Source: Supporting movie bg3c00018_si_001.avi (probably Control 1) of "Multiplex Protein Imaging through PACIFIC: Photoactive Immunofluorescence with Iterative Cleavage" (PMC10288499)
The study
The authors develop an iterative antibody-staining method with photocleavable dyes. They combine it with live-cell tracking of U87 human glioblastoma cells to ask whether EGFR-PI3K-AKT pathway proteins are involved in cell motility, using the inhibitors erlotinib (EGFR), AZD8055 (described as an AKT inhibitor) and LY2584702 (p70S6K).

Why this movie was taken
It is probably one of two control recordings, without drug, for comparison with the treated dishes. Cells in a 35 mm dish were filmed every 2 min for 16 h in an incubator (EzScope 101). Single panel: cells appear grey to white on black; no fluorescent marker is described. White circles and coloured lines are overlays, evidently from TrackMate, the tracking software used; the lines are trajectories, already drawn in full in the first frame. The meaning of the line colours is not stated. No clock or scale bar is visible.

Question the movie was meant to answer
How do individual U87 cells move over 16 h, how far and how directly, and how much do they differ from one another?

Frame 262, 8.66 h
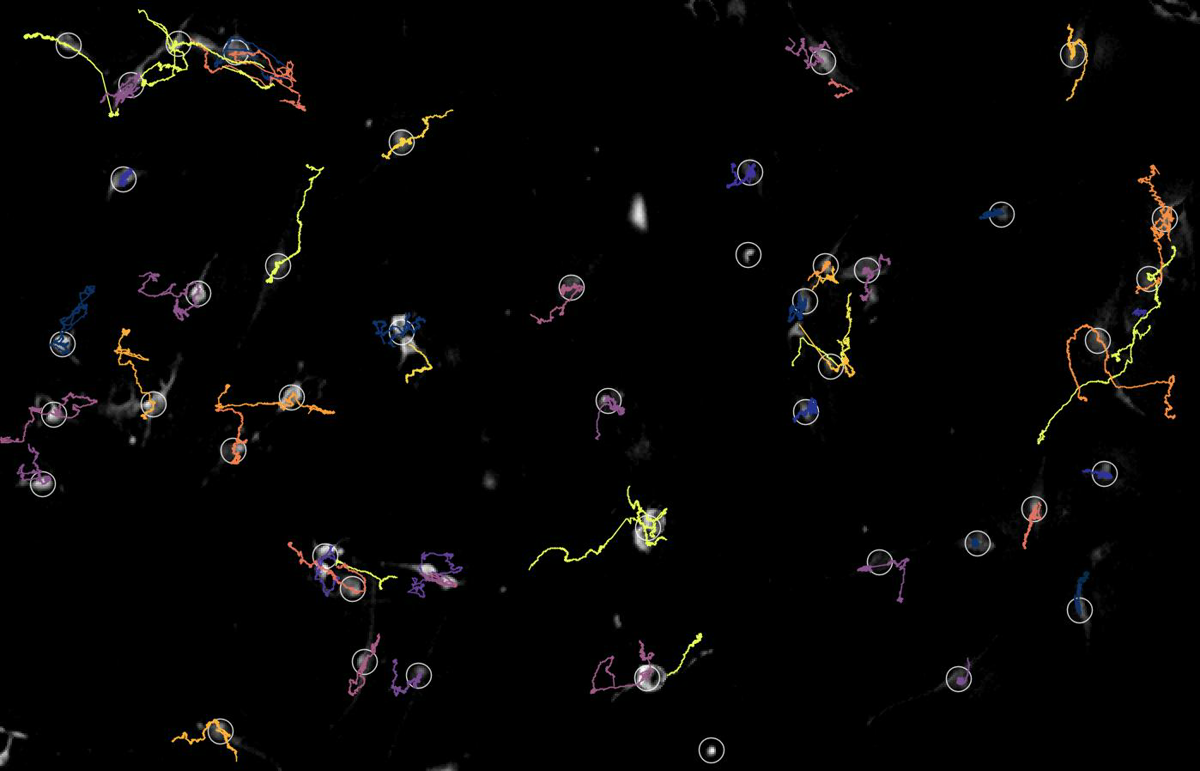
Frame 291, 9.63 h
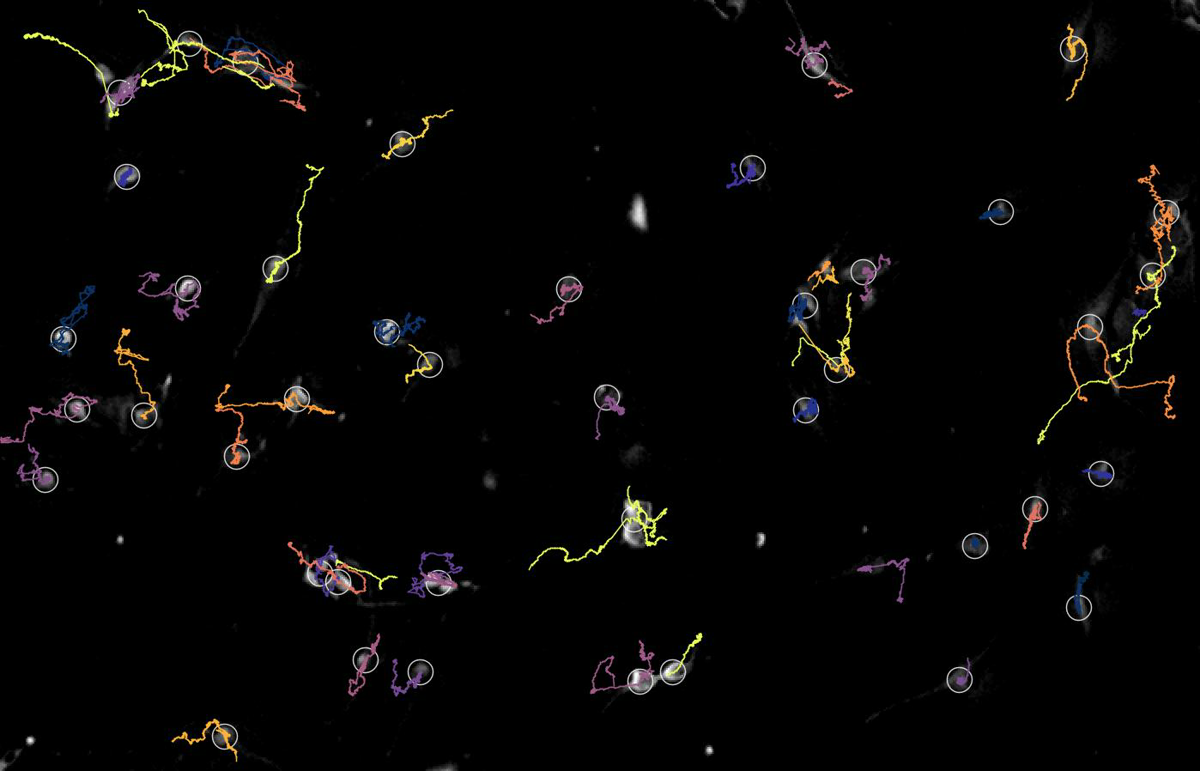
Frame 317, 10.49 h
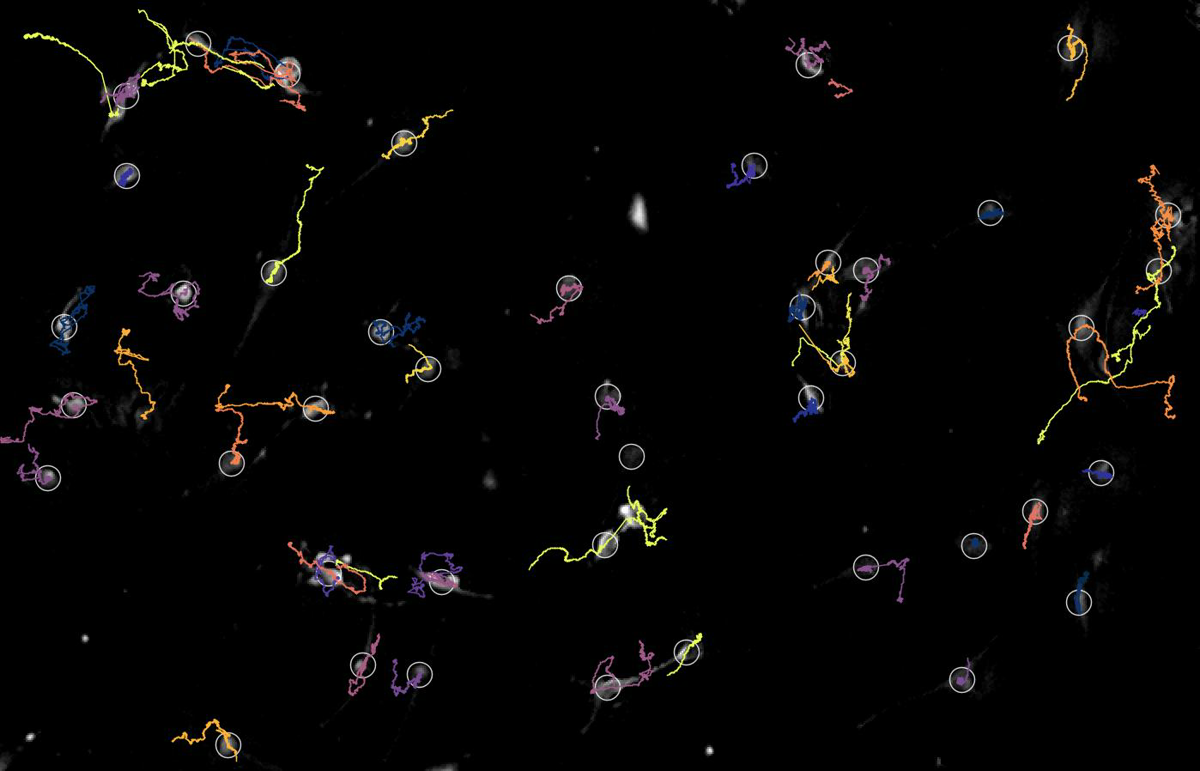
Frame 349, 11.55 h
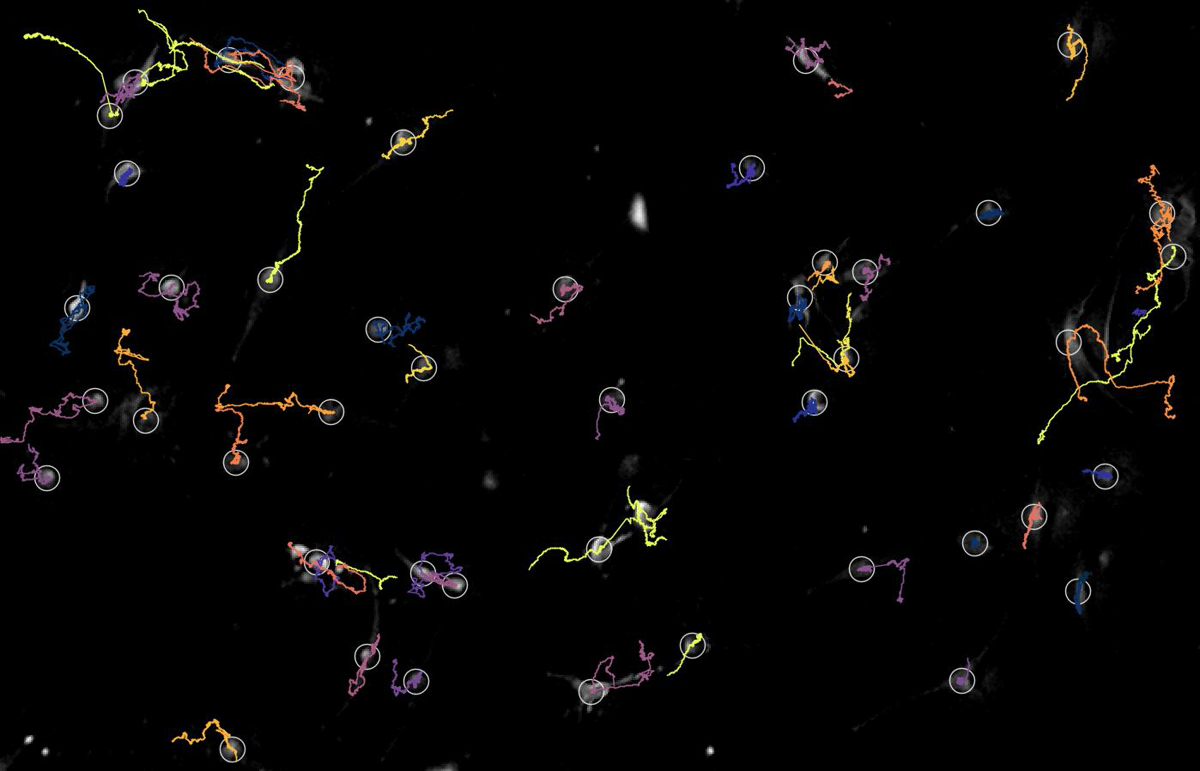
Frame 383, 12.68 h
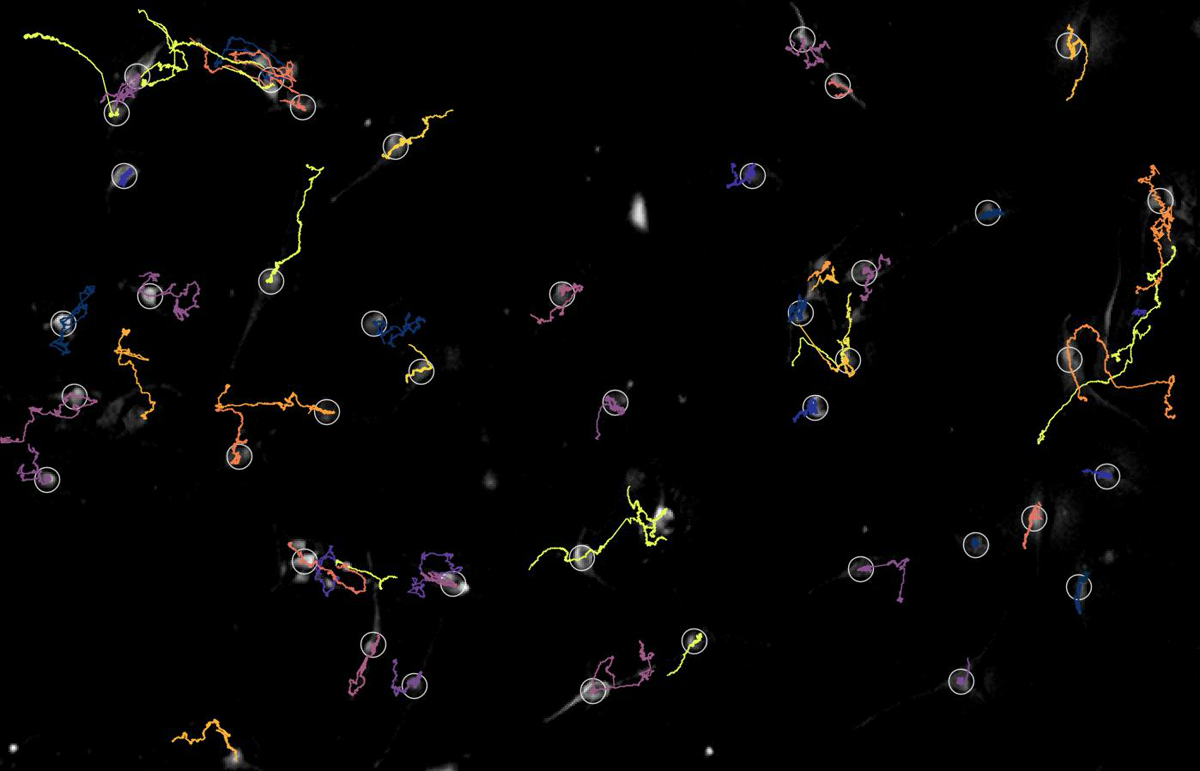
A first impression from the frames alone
Long thin processes of two stalled cells line up into a possible chain, resembling tumour microtubes. The descender almost stops travelling after about 10 h. It nevertheless keeps one straight process several body widths long from about 8.7 h to the end, and late in the movie the tip lies close to where the T-path mother rounded and divided. By 15.5-16 h its upper-right neighbour also has long straight processes at both ends, and the inner one runs toward the descender. Seen in frames: the processes persist, align and are not followed by the cell bodies. Established knowledge: glioblastoma cells can build long membrane tubes that connect cells. Inference: at least some of these processes may be stable connections or probes rather than migratory fronts. Chance alignment or crossing without contact remains possible.

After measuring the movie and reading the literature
Two slowed brain-tumour cells keep long thin arms
Two of two glioblastoma cells examined keep long straight arms for hours, and one arm reaches the line of the other cell's rear arm, but no real connection was tested and the arms fit ordinary slow or paused cells.

What cannot be tested comes first: contact, membrane continuity and signal transfer are out of reach in one plane without a membrane label, and the drawn track covers the meeting point.

In 2 of 2 cells examined, long straight processes are real. The descender travels at 13-16 px/h until about frame 210 (7 h), then at 2-4 px/h. Its front process already exists while it migrates, lengthens from about 60 to 100 px as the body slows, then keeps its direction. A rear process lies close to the ground it crossed. This fits a bipolar migrating cell that has paused; why it paused is untested.

The neighbour's inner process is visible from 5 h, far earlier than reported, though its measured length fluctuates rather than rising steadily. Its body follows: 23.6 px along the axis and 1.5 across between frames 262 and 482. The descender follows less well: 17.5 along and 5.9 across over the same time, and only 2.2 along in the last three hours. There the first reader's "not followed" holds.

In 1 event, over the last one to two hours, the inner process reaches the line of the descender's rear process about 30 degrees off, so it is not a straight chain. The front tip seems to end on ground both daughters have left. In the last frame it looks pulled back, but the automatic trace does not confirm this.

Does the aim exceed chance? Of 16 long processes in one window of this movie, 5 point within 10 degrees of a neighbour, against 5.6 expected. Yet 12 of 16 fall within 16 degrees, where scaling suggests at most about 9 (the scaling is my estimate). Weak attraction is therefore not excluded. Long processes appear in 4 of 4 other movies opened and apparent links in 2 of 4, one seeming to last; two movies were not opened.

The paper treats tracks and confinement ratio only (text passages a check, Figure 5 a check, supplement text; supplement pages 32-39 seen as captions only). The nearest opened paper, PMC10931022, describes U87 nanotubes, microtubes and arms that touch neighbours; PMC3972233 covers bipolar U87 motility, and PMC11457690 functional networks in other cells.

I put ordinary leading and trailing processes at about 78%. A stable tumour-microtube link, at about 7%, is neither shown nor excluded. Nothing new is established; a membrane label with calcium or dye transfer would be the deciding test.

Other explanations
1. Stable tumour-microtube-like connection (about 7%). For: long, straight, hours-long, tip reaches the other cell's rear process. Against: 1 event, near-contact only in the last 1-2 h, oblique, front tip appears to end blind on empty ground; no functional test.
2. Growth guided toward a neighbour or along an old trail (about 11%). For: inner process 5 degrees off a neighbour; 12 of 16 within 16 degrees; front tip near the old division site. Against: 5 of 16 within 10 degrees against 5.6 expected; single-process chance 0.24.
3. Tunnelling nanotube (about 2%). Against: in PMC10931022 (opened) U87 nanotubes formed exclusively by cells or arms moving apart, under 1 um and above the substrate; here a tapered process grows outward. Width and height cannot be measured here, so this is inference.
4. Display or tracking artefact (about 2%). Against: grey-pixel averages over hundreds of frames, speck without drift.

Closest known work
Nearest opened: PMC10931022, live U87 and LN229 nanotubes. Same: cell line, long thin links between cells, lasting up to 360 min (mean 88 min), mean 44 um, max 189 um; microtubes and cell arms that touch neighbours also described. Differs: membrane label, high resolution, formation by moving apart. Left as new: nothing established, only one slow approach to a neighbour's rear process.
PMC3972233 (opened): U87 forced bipolar on 5 um lines, leading and trailing edges cycling. Same: bipolar form. Differs: patterned substrate.
PMC11457690 (opened): microtube networks of patient-derived cells on Matrigel with calcium imaging. Same: 2D tube-linked glioblastoma. Differs: cells, medium, functional test.
Not opened (search results only): PMC7509401 (U87 nanotubes after alpha radiation), PMC12916726 and PMC9103681 (tumour microtubes).

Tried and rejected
The first ring detector failed and was replaced by a local-contrast ring. Automatic traces of the rear process, and of the neighbour's process past x=305, were rejected because of the overlay (a check gave 123-147 px); a check stops there. A descender reading of 140 px at frame 470 came from the T-path overlay. Single-frame tip position is noisy (8-frame displacement median 2.9, 95th percentile 27.6 px), so the last-frame retraction is by eye only and unconfirmed. A chain to a T-path cell was rejected because no cell body is seen there. No scale bar, so no microns.

